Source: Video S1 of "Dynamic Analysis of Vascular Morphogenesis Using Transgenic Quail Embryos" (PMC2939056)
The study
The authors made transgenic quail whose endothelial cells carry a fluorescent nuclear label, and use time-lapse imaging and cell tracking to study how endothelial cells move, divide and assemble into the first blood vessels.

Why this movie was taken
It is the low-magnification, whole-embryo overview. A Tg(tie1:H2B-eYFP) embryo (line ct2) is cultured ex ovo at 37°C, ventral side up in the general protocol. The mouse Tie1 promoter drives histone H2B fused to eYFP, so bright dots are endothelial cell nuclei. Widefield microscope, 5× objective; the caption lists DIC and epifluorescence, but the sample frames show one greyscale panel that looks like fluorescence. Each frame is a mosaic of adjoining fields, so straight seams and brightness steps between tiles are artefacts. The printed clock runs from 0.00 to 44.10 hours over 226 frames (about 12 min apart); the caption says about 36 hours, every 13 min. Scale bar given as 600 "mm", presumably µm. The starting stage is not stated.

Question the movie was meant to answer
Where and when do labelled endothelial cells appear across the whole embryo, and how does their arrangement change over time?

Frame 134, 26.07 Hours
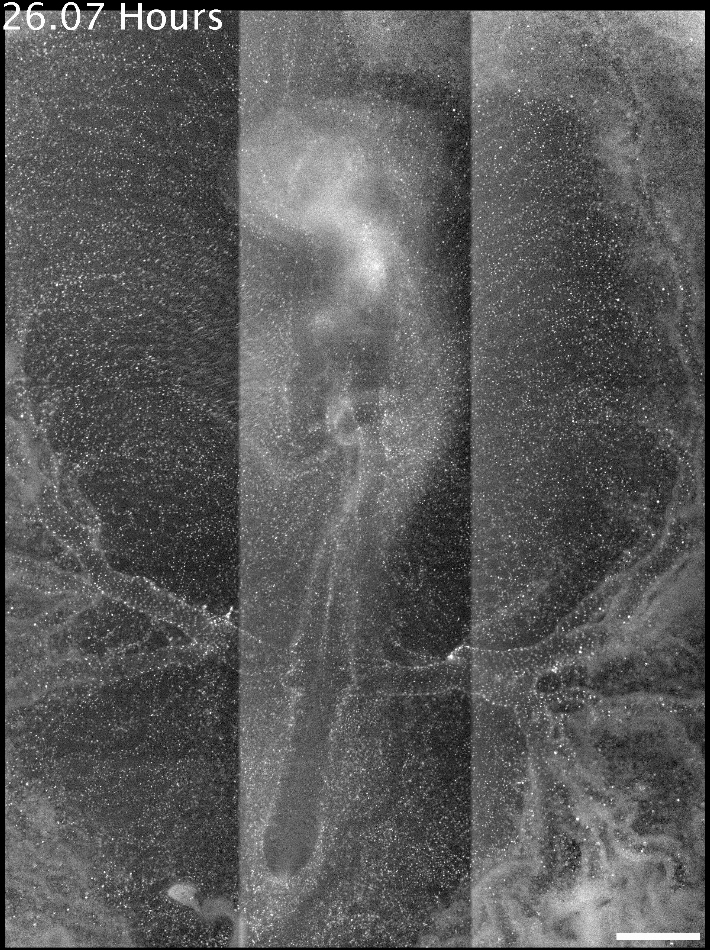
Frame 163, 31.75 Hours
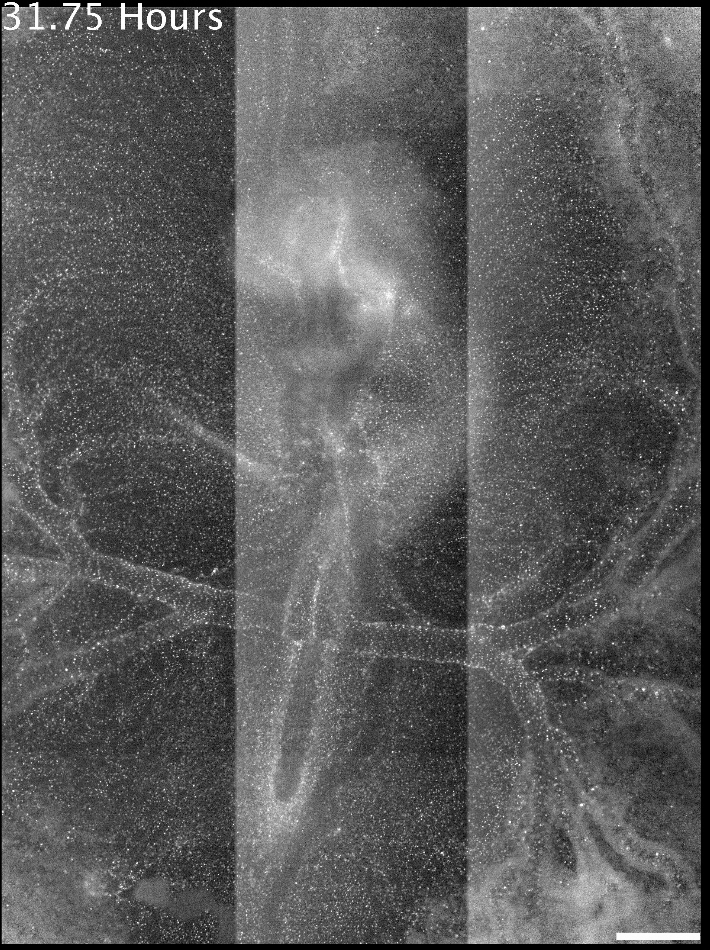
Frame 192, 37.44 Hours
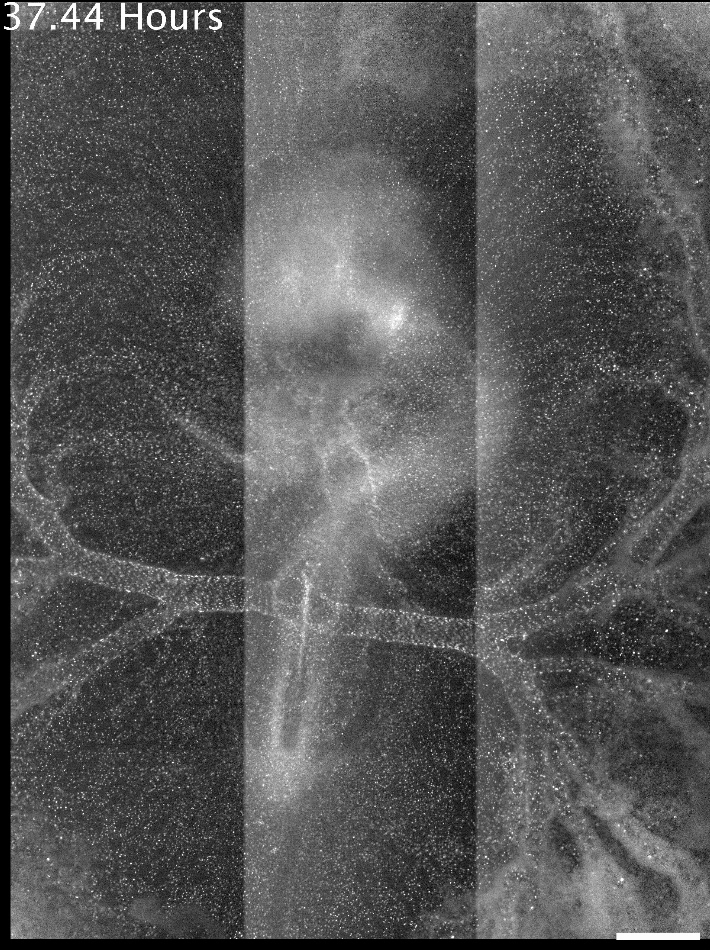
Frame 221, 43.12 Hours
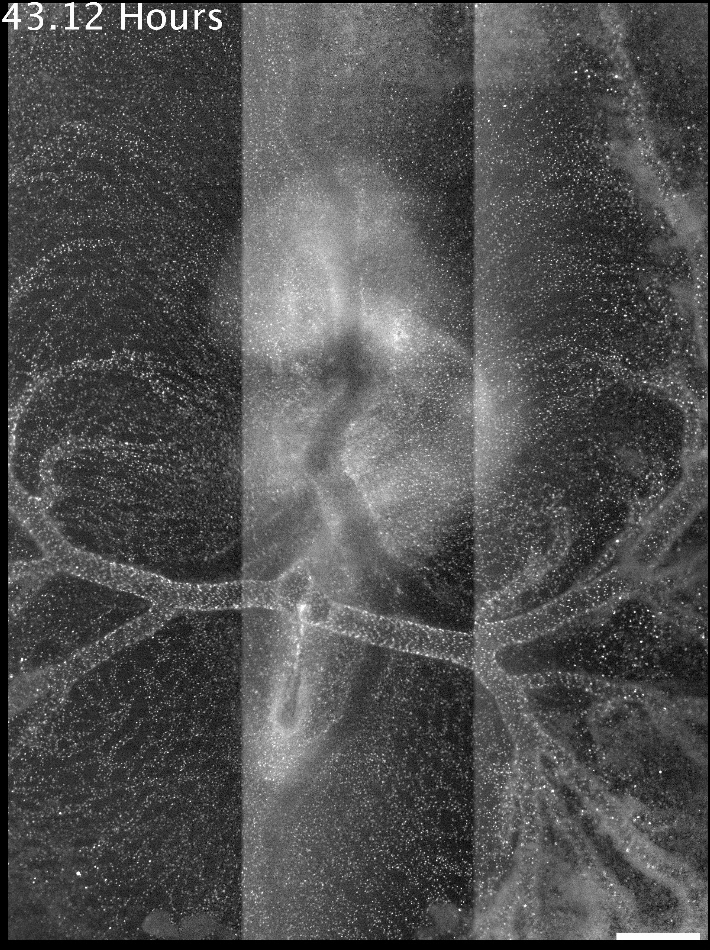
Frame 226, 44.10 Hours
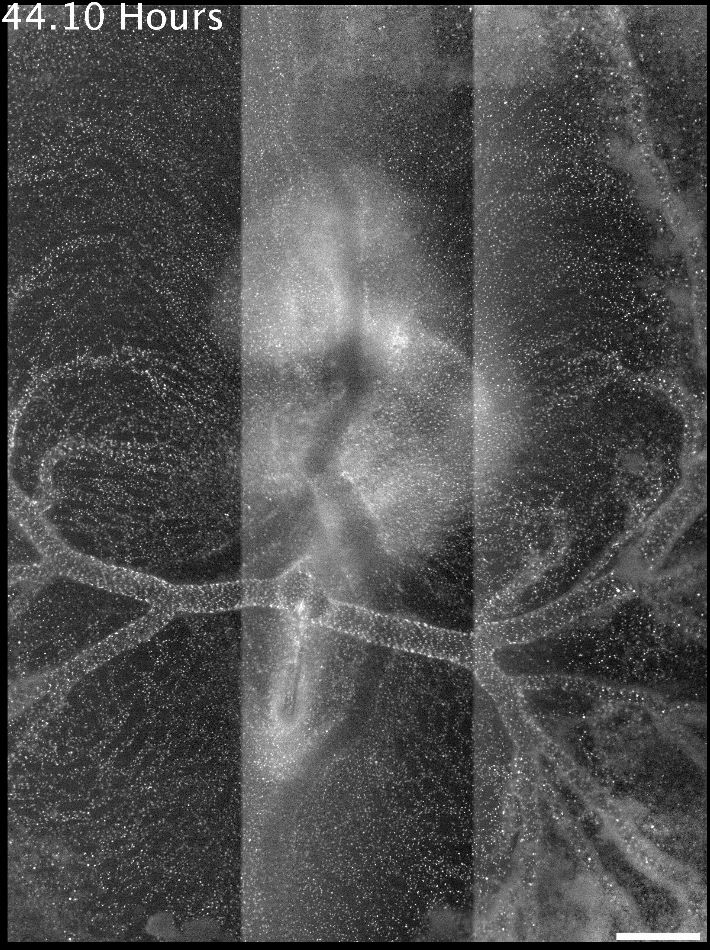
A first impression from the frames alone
The midline line of nuclei goes from lying ahead of the trunks to lying almost entirely behind them. Seen: at about 26-31 h the sharp midline line lies on the head side of the trunk junction. By about 36-37 h it straddles the junction, and by 43-44 h most of it lies on the tail side. The notes describe its tailward lengthening, but its head end also seems to be lost or displaced relative to the trunks. Inference: the trunk roots may shift headward along the aortae; the contact zone may resolve at its front (for example into one lumen without a septum) as it advances behind; or the front may leave focus as the body folds. Disappearance of a septum would be informative, because it would mark completed fusion.

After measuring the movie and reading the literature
Midline aortic line extends tailward, front bends away
In one quail embryo, the line of cells where the two main arteries appear to touch lengthens tailward past the roots of the yolk arteries while its front part fades and bends sideways, so its balance moves from the head side to the tail side of those roots.

Limits first: this is one embryo, in a flattened view, with no somites visible. Whether the wall between the aortae is removed, tilted or hidden needs a z-stack or sections and could not be tested. None of the four other movies opened reaches this stage.

In bird embryos two dorsal aortae form side by side and come together at the midline near the roots of the arteries to the yolk. Here a bright line of endothelial nuclei appears between them, first on the head side of the yolk-artery trunks.

The reported shift is real in direction but overstated. Relative to the trunk centre, 4% of the line's signal lies tailward at frame 130, 20% at 162, 51% at 210 and 63% at 226; by thresholded length the last value is 83%. Less than half of the final length lies beyond the trunks' tailward edge. Most of the change is growth: the back end advances from about 12 to 57 px behind the trunk centre. Signal on the head side falls by 45%.

The front does not simply vanish. Its wall bows sideways by about 70 um between two dark round areas at the trunk roots, so a straight measuring band misses it. Followed along the bend, its contrast falls from 73-78 to 35, still above the largest of 80 random paths, 28, although those paths were drawn away from the junction. Neighbouring vessel walls change far less. Against a purely local change, the root part dims almost as much from frame 210, and the tail part dims in the last six frames.

Headward sliding of the trunks does not explain the reversal: from frame 175, marks in all three segments of the line drift headward relative to the trunks, by 1-11 um/h, the wrong sign. A small slip in the other direction at frames 130-155, about 8 px, may have contributed.

The best reading, about 0.6, is that contact between the aortae extends tailward while the older part of the wall bends and weakens. That the line is the apposed aortic walls, and the dark areas are lumens, is inference. Tilt or masking remains a serious rival for the dimming, about 0.3.

I did not find this in the source text passages read or in any of its five figures. Head-to-tail aortic fusion, with aortae unfused behind the vitelline connection, is already described in chick (PMC5536871). What is left as new is a live view of bending and dimming at that level, in one quail embryo.

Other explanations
1. Trunk roots slide headward along the aortae, leaving the line behind: about 0.1 as main cause. Against: during the reversal (f175-226) marks drift 1-11 um/h headward relative to the trunks in all three segments, the wrong sign. For: at f130-155 the head segment drifted +11.9 um/h, about 8 px over 4.9 h, so a small earlier contribution is possible. Untested: motion against somites.
2. Tilt, depth change or masking as the body folds: about 0.4 for the loss ahead of -45 px, where haze spreads, and about 0.3 as the main cause of the late dimming. For: all parts of the line dim in the last 6 frames and background rises; S2 shows the edge of the anterior intestinal portal moving tailward over the aortae. Against: adjacent trunk walls stay sharp; general Methods describe z-projection of 7-13 planes for fluorescence, though not stated for this movie.
3. Removal of the wall to make one lumen: about 0.15 by the last frame. For: contrast falls. Against: trace 34.8 against null maximum 28.3, and two separate dark areas remain. Needs a z-stack or sections, which cannot be run here.
4. Display or seam artefact: about 0.03. Seams at about x=240 and 472, maxima near 250 throughout.

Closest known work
Nearest: PMC5536871 (opened by passages), chick. Paired aortae start to fuse at E2.25, fusion runs anterior to posterior, and the aortae are unfused posterior to the aorta-vitelline connection at E3. Same: direction and the vitelline level as landmark. Left as new: a live record, in 1 quail embryo, of the line crossing that level with bending and dimming of its front and root parts.
PMC7717972 (opened): review, avian aortae fuse by about HH13.
PMC7986287 (opened): mouse, fusion from mid-embryo to tail at E9.5.
PMC11129854 (opened): human case; says fusion spreads posteriorly and that a variant with a persistent septum exists.
PMC2939056 (source): pre-fusion stages.
PMC8127023 (mouse vitelline artery remodelling) could not be opened. A quail/chick paper on a vascular inhibitor wave and aortic fusion is recalled only; searches did not return it.

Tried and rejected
An automatically refined axis saturated and jumped; replaced by a hand-anchored one. The straight-axis front position at f220-226 was rejected as proof of disappearance because the wall bends out of the band. The idea that dimming is confined to the front was dropped: root and finally tail parts also dim. By eye, marks ahead of the trunks seemed to move tailward before about f130, but correlation gave headward drift at f105-130, so early drift is not relied on. First null run failed and was repeated. Lengths at f156-164 depend on threshold. Somite registration was impossible.

